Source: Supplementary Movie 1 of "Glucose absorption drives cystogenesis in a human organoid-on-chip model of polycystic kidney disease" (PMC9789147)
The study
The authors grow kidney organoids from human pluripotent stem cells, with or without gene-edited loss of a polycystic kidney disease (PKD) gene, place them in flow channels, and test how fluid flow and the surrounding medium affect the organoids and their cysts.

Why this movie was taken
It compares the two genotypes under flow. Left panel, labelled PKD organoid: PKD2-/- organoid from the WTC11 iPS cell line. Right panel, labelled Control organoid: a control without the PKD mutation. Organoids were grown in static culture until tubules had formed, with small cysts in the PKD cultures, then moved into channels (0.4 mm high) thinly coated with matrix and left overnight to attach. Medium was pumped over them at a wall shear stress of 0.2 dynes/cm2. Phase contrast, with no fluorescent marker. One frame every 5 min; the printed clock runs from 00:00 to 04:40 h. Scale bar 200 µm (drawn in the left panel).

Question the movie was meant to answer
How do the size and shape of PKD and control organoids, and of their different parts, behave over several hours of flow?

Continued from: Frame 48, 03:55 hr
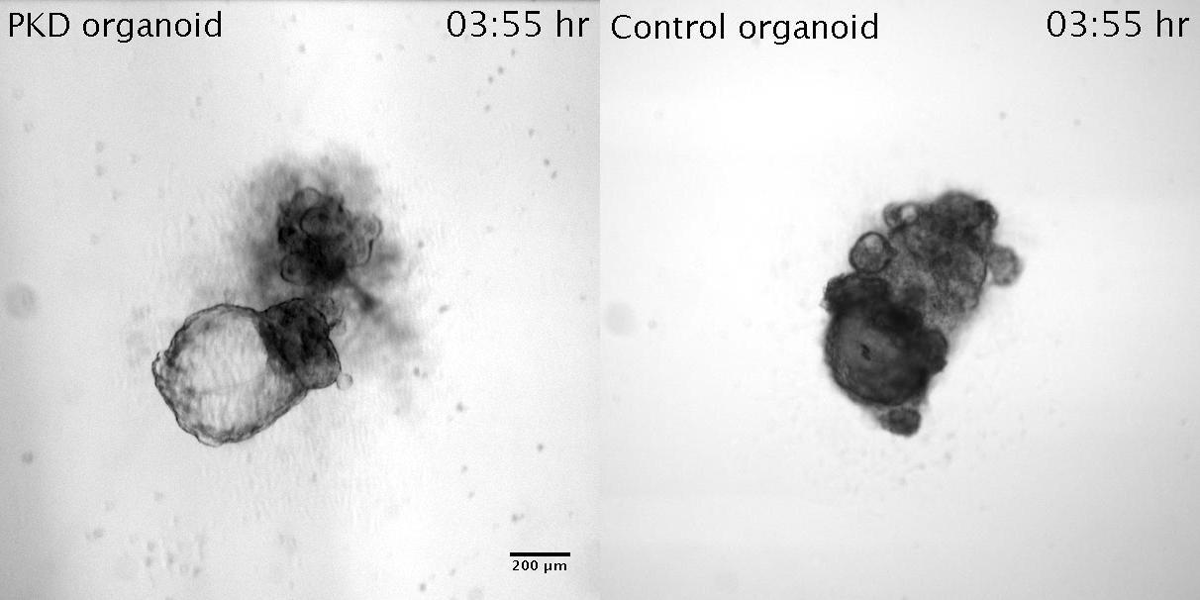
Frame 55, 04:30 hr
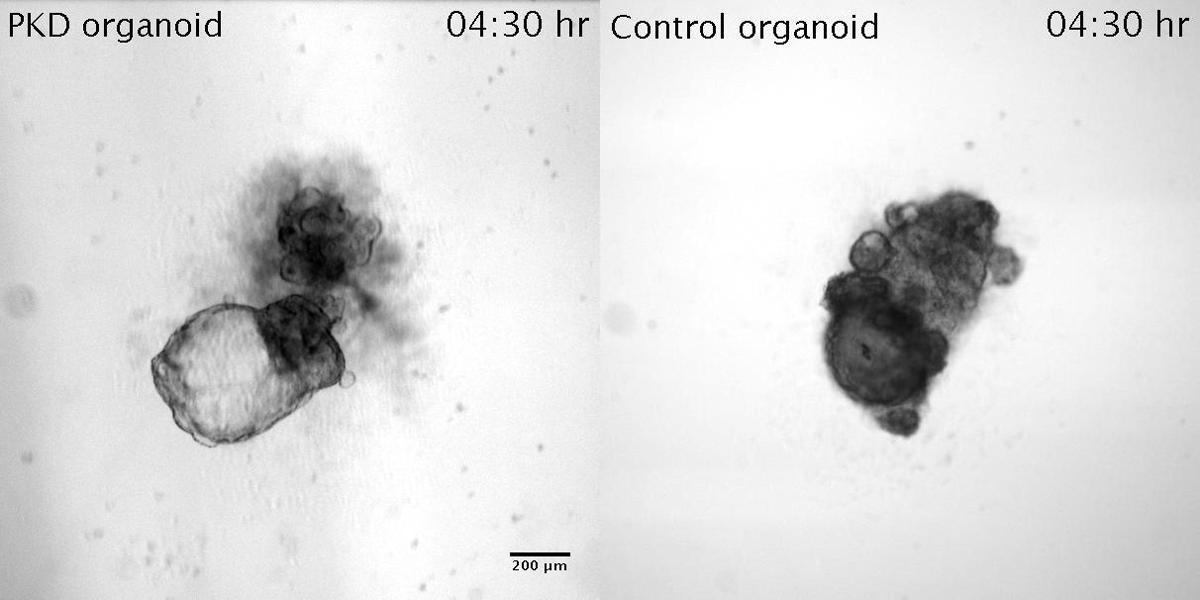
The PKD2-/- cyst is now expanding very little over most of its main chamber: the free end, the upper wall and the lowest part of the wall hold their places to within about 10 µm over 35 minutes. Only the stretch of lower wall next to the lobe still bows outward, by about 12 µm. Net fluid entry has probably slowed, either because the wall is resisting more or because transport is closer to balance, though growth in depth would be invisible here.

The dense end still moves gradually. The small lobe and its bleb creep outward about 15 µm together, adding 2-3% to overall length, while the notch between lobe and main chamber partly opens out. Continued rolling fits, because the dark tissue changes its overlap and its upper edge shifts about 10 µm. Pressure shared between connected lumens could also push the lobe and the neighbouring wall out.

The free end is smoother, with its blister drawn into a single pointed contour, but a thin blister remains on the lower wall. The lumen fold persists, suggesting some slack.

The control's lobe and buds keep their size.

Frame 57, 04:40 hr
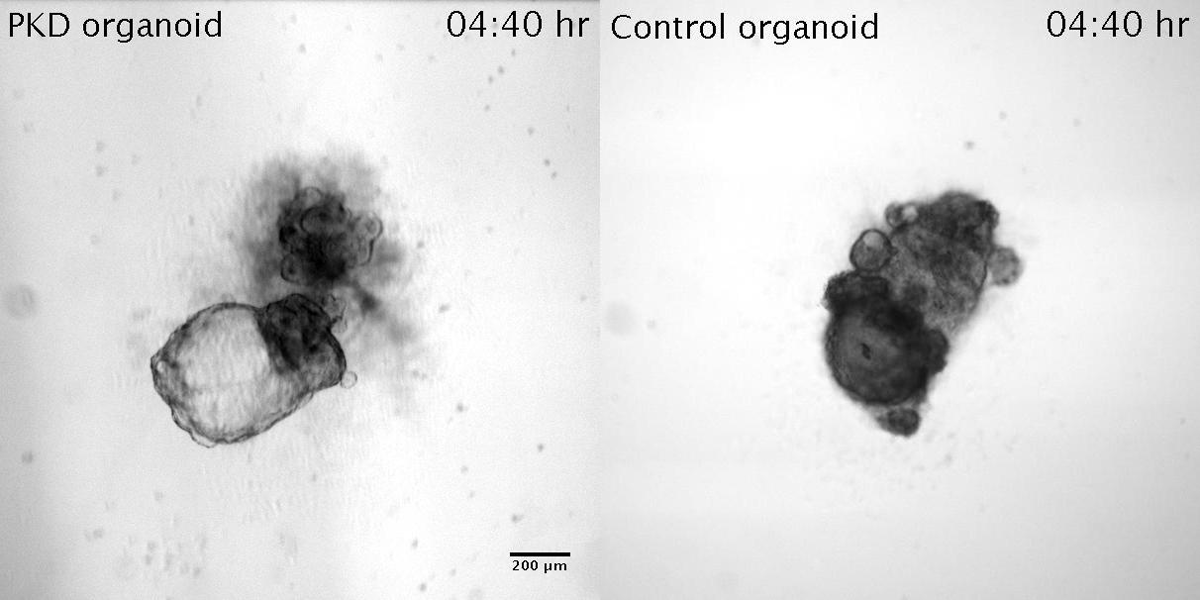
The PKD2-/- cyst has almost stopped changing over these last ten minutes. Its main chamber, lumen fold and lower-wall blister all keep their form, and the small lobe and its bleb move outward by about 5 µm at most, which is too little to distinguish from rolling or measurement error. At the slow rates seen earlier, ten minutes would add little anyway, so this does not show that fluid entry has stopped.

Across the whole recording, the thin-walled cyst lengthened, widened and rounded within hours, its inner creases fading while small blisters persisted on its wall. This still fits solute and water entering a slack epithelial sac better than tissue growth by cell division. Rolling and the single focal plane leave its true volume gain uncertain. The neighbouring cluster kept its size but crept roughly 15-25 µm away from the cyst, perhaps pushed by it.

The control kept its overall size throughout. One bud beside the large lobe crept outward by roughly 20 µm and gained a small clear pocket, which could be slight fluid gain or a turn. The control had no comparable cyst at the start, and neither organoid is shown without flow, so this pair alone cannot separate the effects of PKD2 loss, existing cyst structure and flow.

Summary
A kidney organoid's tubule epithelium seals closed lumens and moves solutes across itself, with water following. Lumen size depends on net transport and wall compliance. PKD2-/- tubules readily become cysts (PMC4620584).

Here the PKD2-/- cyst began as a slack, creased sac. Until about 00:25 it mostly shifted: it swung about 20 µm between 00:10 and 00:15, then partly settled back. By 01:00 its lower wall and small lobe had moved outward; by 01:35 the free end and upper wall followed, partly as a pivot. From 01:35 to 03:20 the main chamber widened and rounded. Then most of it changed little while its dense end and the adjoining lower wall crept outward. By 04:40 the cyst complex was about 25% longer, the main chamber about a quarter to a third wider, and the profile area, dense tissue included, roughly 60% larger. Solute and water entry, with wall unfolding, is the likeliest cause. Inner creases faded, but the outer wall stayed blistered. Rolling contributed, so volume is uncertain.

The attached cluster of rounded structures hardly changed size but crept roughly 15-25 µm away from the cyst. The control's profile stayed within about 2%. One of its buds crept outward and gained a small clear pocket, perhaps slight fluid gain or a change in orientation.

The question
The movie answers the question partly. Under flow, the PKD2-/- cyst enlarged in profile and rounded within hours, while the rounded cluster of the same organoid barely changed size and the control's lobe and buds nearly kept theirs. Comparing 00:00 with 01:35, 03:20 and 04:40 shows this best; 00:15 shows mainly displacement. The response therefore differs between parts of one organoid as well as between the two organoids.

This movie alone cannot say whether flow causes the expansion, because no static organoid is shown. The paper's companion movies narrow this, with one PKD2-/- organoid each. A second one under flow gained about a third in whole-organoid profile by 04:25. One in non-diffusive static culture gained about 5% by 04:40, and one in 25 mL of still medium about 16% by then and 30% by 12 h. Expansion without pumping suggests that exposure to enough medium matters, perhaps more than shear itself. None of these separates PKD2 loss from already having a cyst, and volume and transport mechanism remain unmeasured.

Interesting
The cyst may be running out of headroom. By 03:20 its narrower width, roughly 430-440 µm, exceeds the 400 µm channel height, so it cannot be a sphere. Contact with the roof could flatten it, slow widening and raise local shear. The size mismatch is fairly sure, contact is a guess. Side-view imaging and taller channels at matched wall shear would test it.

The small lobe looks clear at 01:35, dark at 03:20 and partly separate at 04:40. It may be a distinct lumen, a side pocket of the main one, or tissue turning in and out of overlap. I favour turning, with moderate confidence. Injecting dye into the main chamber and imaging in three dimensions would show whether the lumens connect.

The bleb at the lobe's tip also seems to enlarge, from roughly 40 to 55 µm across, and becomes clearer. It may share fluid with the lobe or be a sealed compartment filling by its own transport. Confidence is low, since the lobe partly covers it at first and focus affects its edge. Lumen tracers, cell-type markers and chloride or glucose transport inhibitors could test this.

